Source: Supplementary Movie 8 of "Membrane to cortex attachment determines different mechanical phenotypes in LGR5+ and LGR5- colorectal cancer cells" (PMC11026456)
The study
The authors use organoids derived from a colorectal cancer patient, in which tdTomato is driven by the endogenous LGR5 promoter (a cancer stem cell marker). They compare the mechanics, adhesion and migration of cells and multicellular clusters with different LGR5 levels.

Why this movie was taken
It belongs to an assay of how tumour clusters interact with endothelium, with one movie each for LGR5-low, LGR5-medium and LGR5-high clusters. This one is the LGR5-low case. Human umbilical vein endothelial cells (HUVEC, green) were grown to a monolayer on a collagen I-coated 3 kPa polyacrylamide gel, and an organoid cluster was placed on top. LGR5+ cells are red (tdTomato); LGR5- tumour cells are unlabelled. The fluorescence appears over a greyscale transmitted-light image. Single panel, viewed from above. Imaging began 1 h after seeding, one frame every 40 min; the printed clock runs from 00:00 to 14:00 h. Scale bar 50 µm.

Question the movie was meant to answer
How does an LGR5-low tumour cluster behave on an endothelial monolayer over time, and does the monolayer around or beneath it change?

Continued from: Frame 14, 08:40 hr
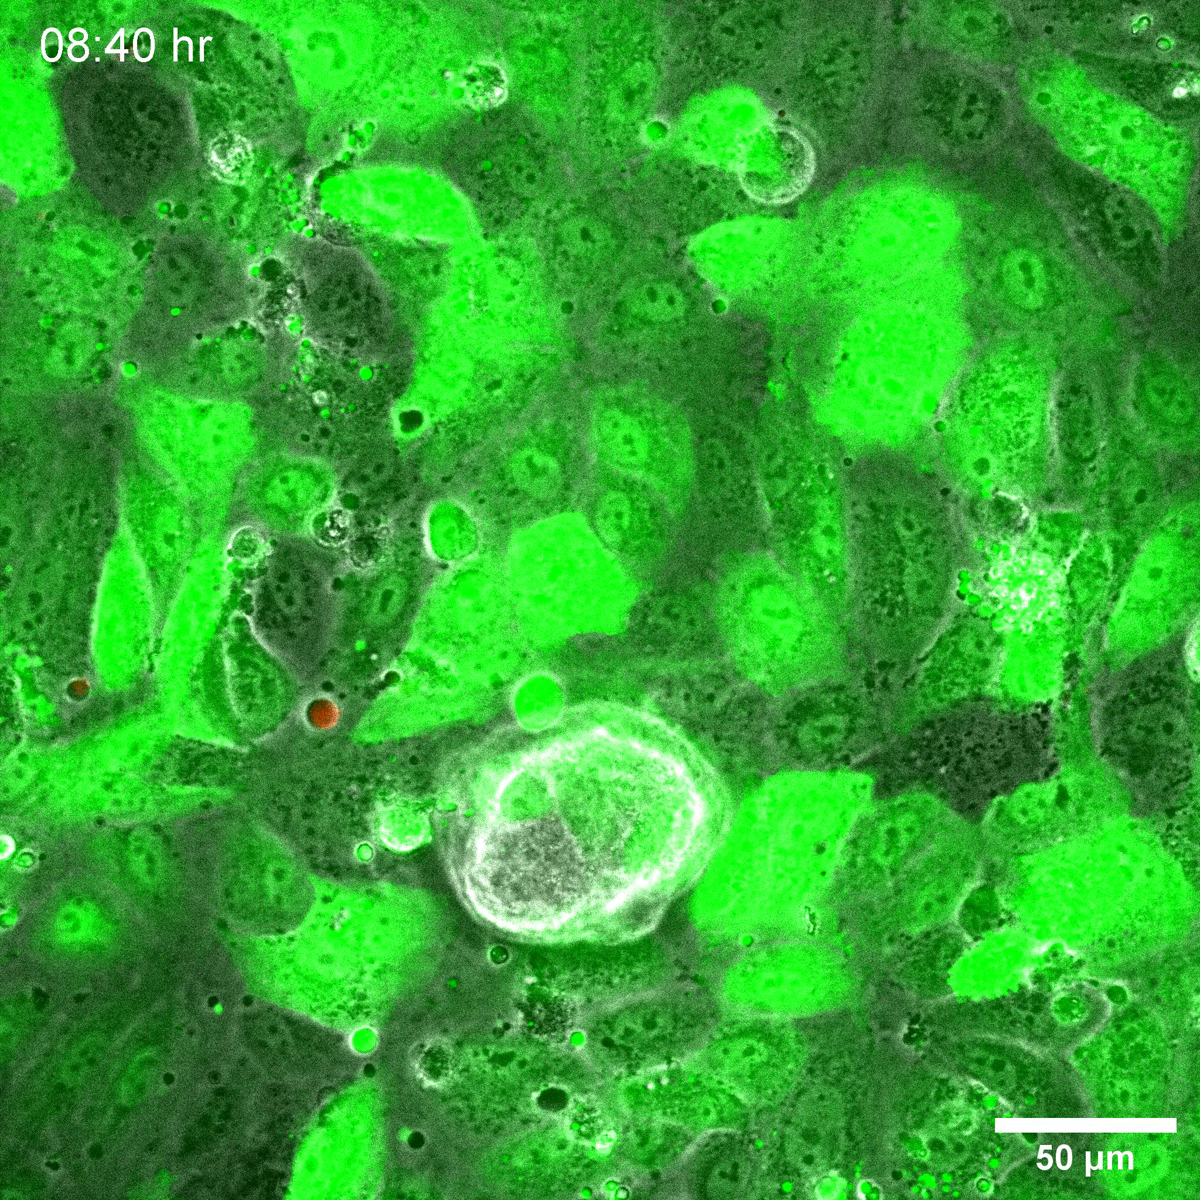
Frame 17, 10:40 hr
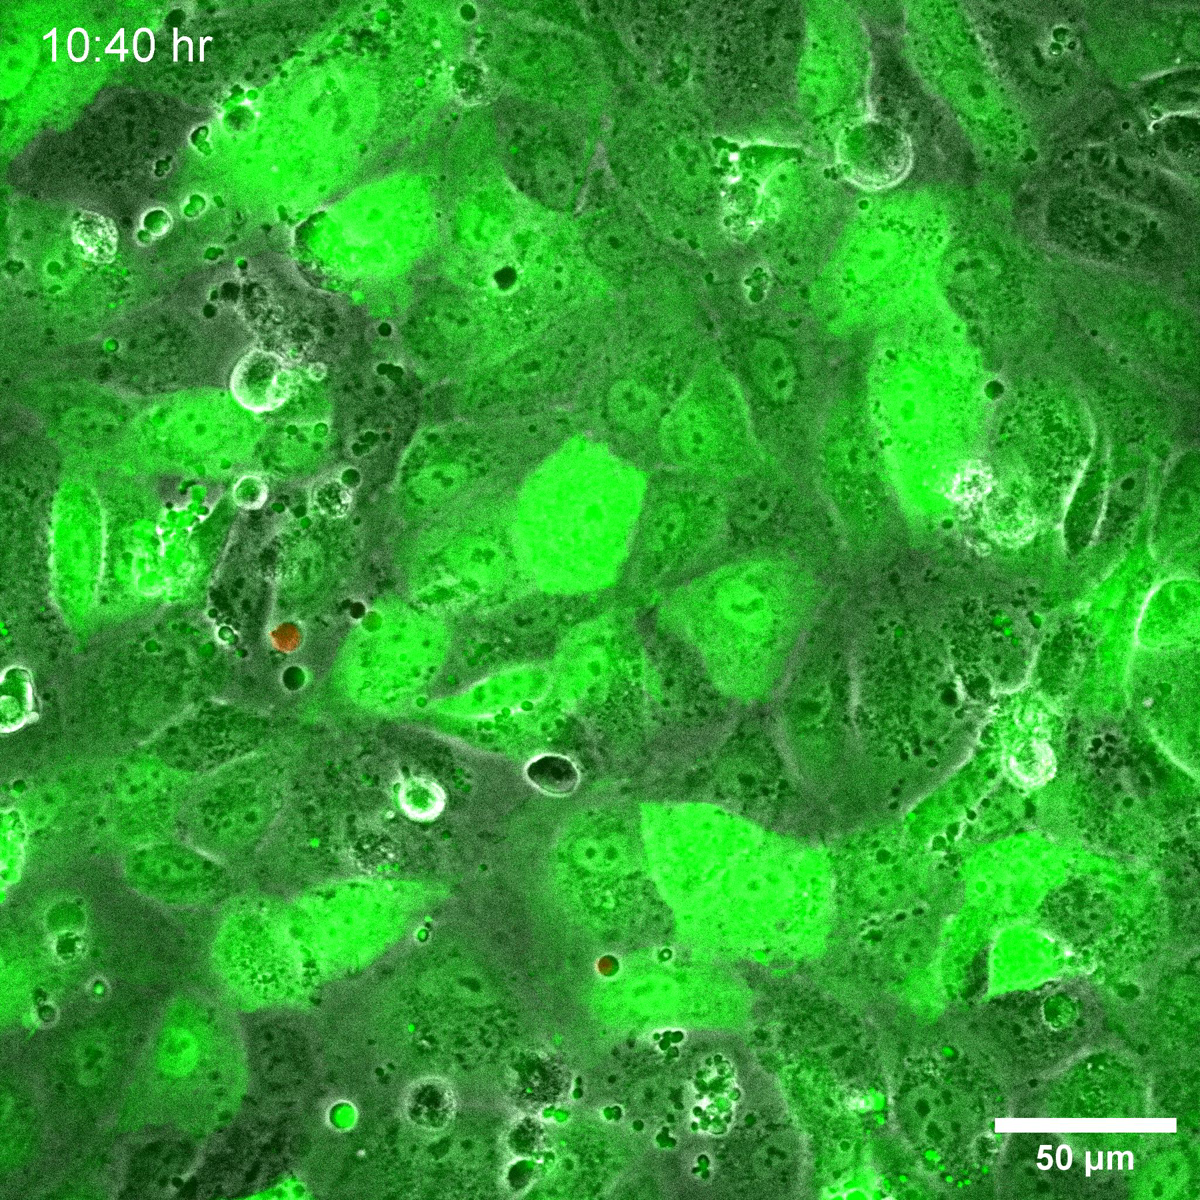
The cluster has lost its hold on the endothelium. By 09:20 it is gone from the field and has not returned by 10:40. Its centre would have had to travel roughly 140 µm or more in 40 minutes, so it probably detached and was carried away or floated out of focus. Dispersal or transmigration of so large an aggregate that quickly is unlikely, and no tumour cells are evident within the monolayer. A small tdTomato particle, probably one seen earlier far to one side, moved some 80 µm between frames, showing that loose material is easily transported here.

HUVECs with nuclei and borders lie where the cluster rested, so it left no large hole, but two of them are failing. The dark patch beneath it is indeed a weakly labelled cell, with a nucleus visible at 09:20. Spread over about 45 µm at 08:00, before the cluster settled on it, it has drawn in to about 22 by 26 µm at 09:20 and is a refractile body of about 15 by 11 µm at 10:40, probably dying or being extruded. The labelled HUVEC beside it, already narrowing at 08:00, is probably the beaded body seen there at 10:00. The first cell's main contraction thus overlaps the cluster's brief stay, so contact or the pull of its departure could have contributed, but HUVECs far away also died. A smooth, weakly labelled strip beside the shrinking cell may be thin HUVEC margin or a narrow opening.

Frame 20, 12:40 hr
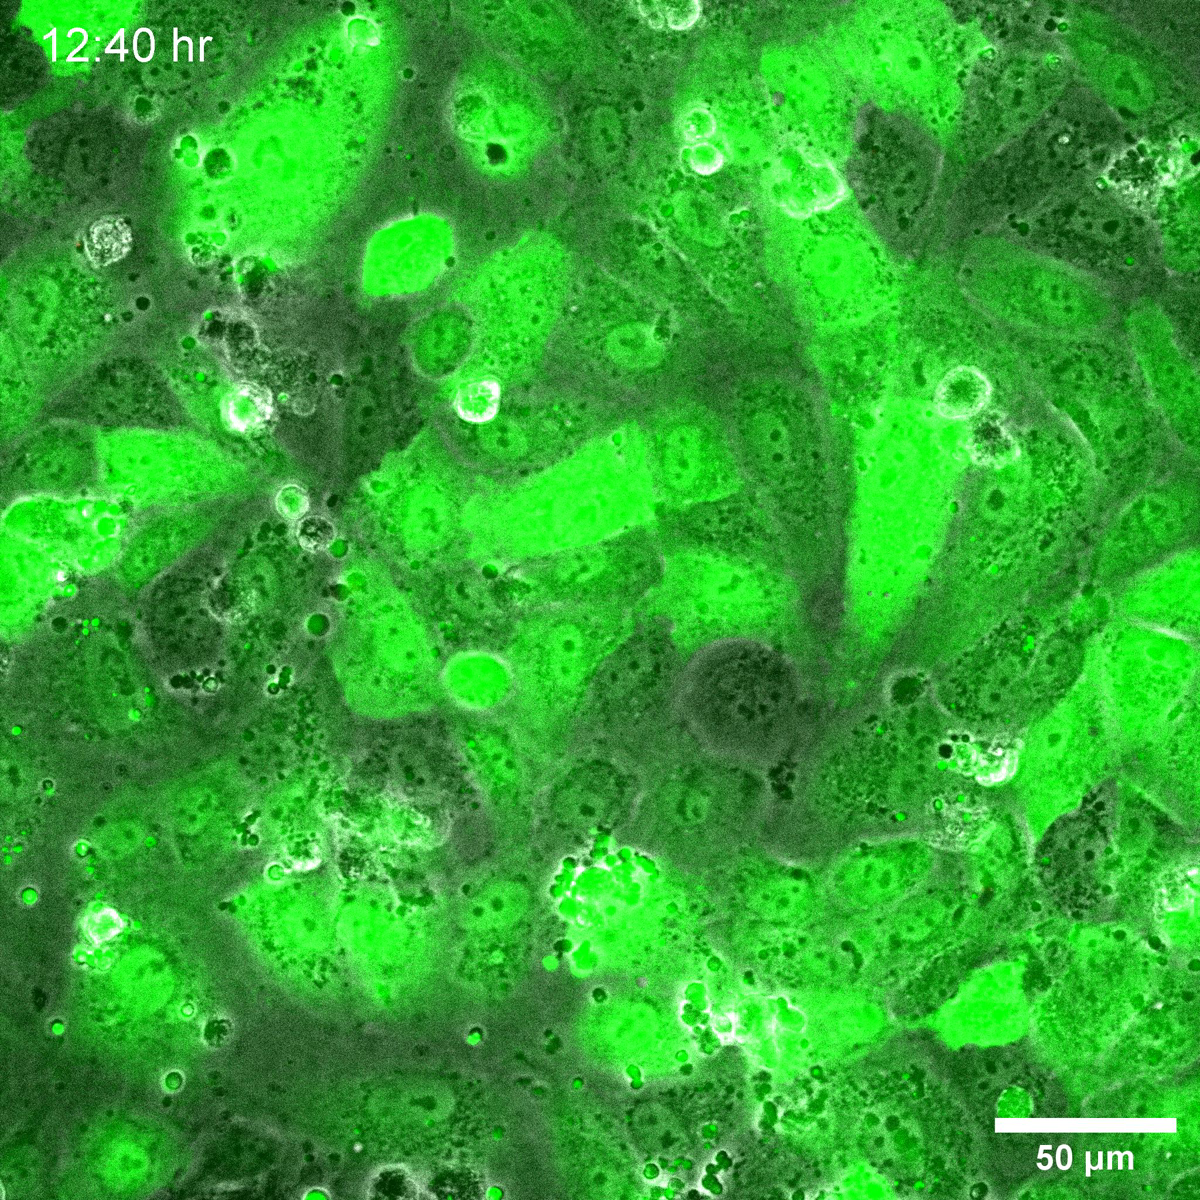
The endothelium now turns over on its own: individual HUVECs die or round up while neighbours spread to keep the sheet closed, with no sign of the tumour cluster returning. The refractile cell left near the cluster's last site is gone by 11:20, and HUVECs cover its place without an evident hole, supporting extrusion and release.

A large, bright HUVEC below that area stays broad and intact until 12:00. By 12:40 a heap of blebs about 30 µm across sits on the edge of what is probably the same cell, now narrower, and more refractile debris lies on its neighbours. In apoptosis, actomyosin contraction drives such blebs outward, but from above the heap could be this cell blebbing or another dying cell lying on it. Nucleated HUVECs occupy much of the ground it gave up, so neighbours keep pace with the change.

A weakly labelled cell goes from irregular to oval to a smooth disc about 32 µm across. Dark, nucleolus-like spots remain in it and it forms no blebs, so weakening adhesion explains the rounding better than mitosis or death; label alone cannot exclude an LGR5-negative tumour cell. Death continuing without the cluster shows that HUVECs here die without present tumour contact. The larger tdTomato particle, stable until 12:00, has also gone.

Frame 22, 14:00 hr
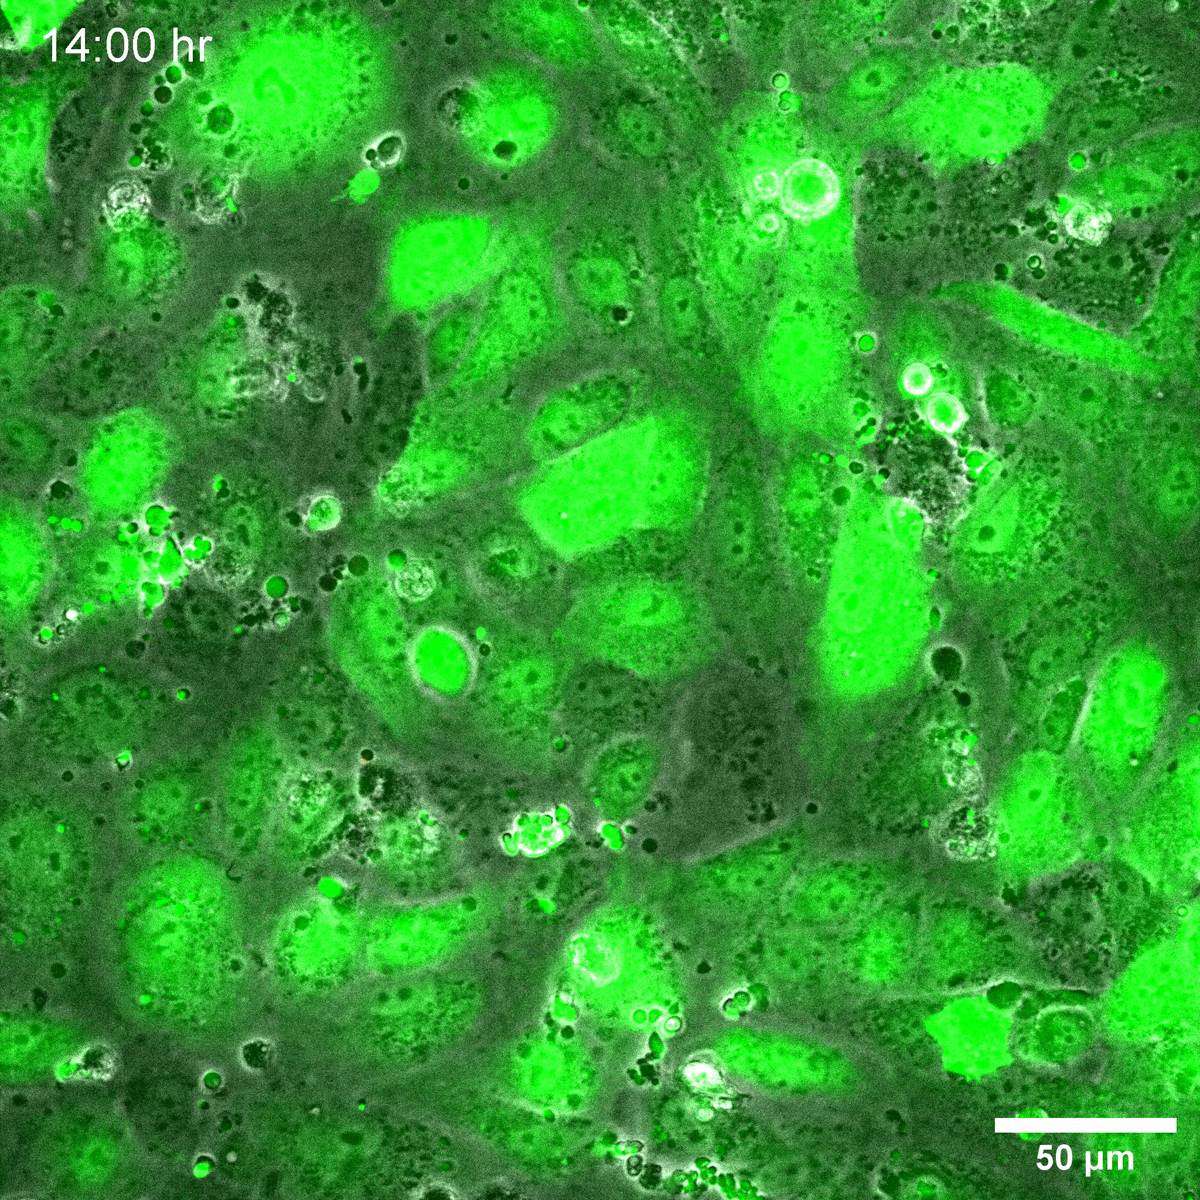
The endothelium ends the movie still renewing its sheet, and the tumour cluster never returns. The weakly labelled disc near its last site re-spreads into a broad, irregular HUVEC-like cell by 13:20 and stays flat at 14:00. With no pair of daughters evident, it probably rounded through a transient loss of adhesion rather than completing division.

The bright HUVEC at the blebbing site is spread again at 13:20 and 14:00, with a shrinking heap of vesicles still on its edge, so the blebs were probably the remains of another dying cell lying on it. This HUVEC may be taking some of them up, though that is a guess. More beaded apoptotic material lies apart, as a compact group about 20 µm across. Beside another elongated HUVEC, refractile debris gives way to a dark granular mass, probably degenerating material, yet neighbours still surround it without a clear opening.

This LGR5-low cluster thus adhered weakly, stayed cohesive and left within about 9 h, with no large breach visible. Death and shape changes persist without it, so most cannot be assigned to tumour contact; the cell that contracted beneath its last resting place remains a possible exception.

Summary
A tumour cluster on endothelium is held together by its own cell-cell junctions and can stay only if its contacts with the HUVECs below outlast the forces pulling it away. Here cohesion outlasted attachment. At 00:00 the cluster was compact with at most a trace of tdTomato. By 02:00 its raised body had flattened to about half as much area again on a nearly stable footprint, and by 04:00 it had moved about 25 µm, slowly enough for crawling, and probably rotated. After 05:20 it made jumps of roughly 65-95 µm between frames, with smaller steps between them. It stayed in one piece, smoothed from lobed to oval by 07:20, and was gone from the field by 09:20. The jumps are too fast for typical collective crawling, so it probably slid, rolled or lifted and resettled, perhaps moved by medium flow.

HUVECs covered the vacated sites. Throughout, individual HUVECs rounded, blebbed or fragmented, and debris increased through 14:00, while neighbours kept the sheet largely closed.

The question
The movie answers the question partly. This LGR5-low cluster stayed cohesive, adhered weakly, moved over the monolayer and disappeared, probably by detaching (00:00-08:40, then 09:20 onward). It did not visibly invade the endothelium or open a large hole: nucleated, bordered HUVECs occupied its former sites at 06:00, 07:20 and 09:20. At its last site one weakly labelled HUVEC contracted during or just after the cluster's stay (08:00-09:20), and its neighbour probably fragmented by 10:00, so contact may have affected them. The monolayer also lost cells far from the cluster and after it left (10:40-14:00), so contact need not be the cause. A view from above cannot exclude small junctional gaps or invasion beneath the cluster, and the departure itself was not captured. In the companion movies, the LGR5-medium and LGR5-high clusters remained on their monolayers to 14:00, with steps no larger than about 30 µm per frame. That contrast is suggestive, but one cluster per level cannot establish that low LGR5 causes weak adhesion.

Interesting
First, early flattening, rotation and slow travel gave way to release, so contacts may have weakened rather than matured. I am moderately sure of the sequence, not of its cause. Frames every minute, tracer beads for flow, traction maps and controlled shear would separate active motion from passive transport.

Second, the cluster kept a double outline through its moves, but the LGR5-medium cluster that stayed shows a similar one, so the outline alone does not explain release. One guess is outward-facing apical membrane: unattached colorectal cancer spheroids can carry apical proteins on their outer surface [PMC6519031], which could limit adhesion. Ezrin, ZO-1 and β1-integrin staining of clusters at each LGR5 level would test it.

Third, the HUVEC beneath the last resting place shrank from about 45 µm across to a refractile body of 15 by 11 µm (08:00-10:40) and was gone by 11:20, and neighbours covered its place. Closure is fairly secure; extrusion is probable; a role for the cluster is open, because similar deaths occurred elsewhere. VE-cadherin and caspase reporters, with cluster-free and unilluminated controls, would test the mechanism and whether clusters, culture or light promote death.

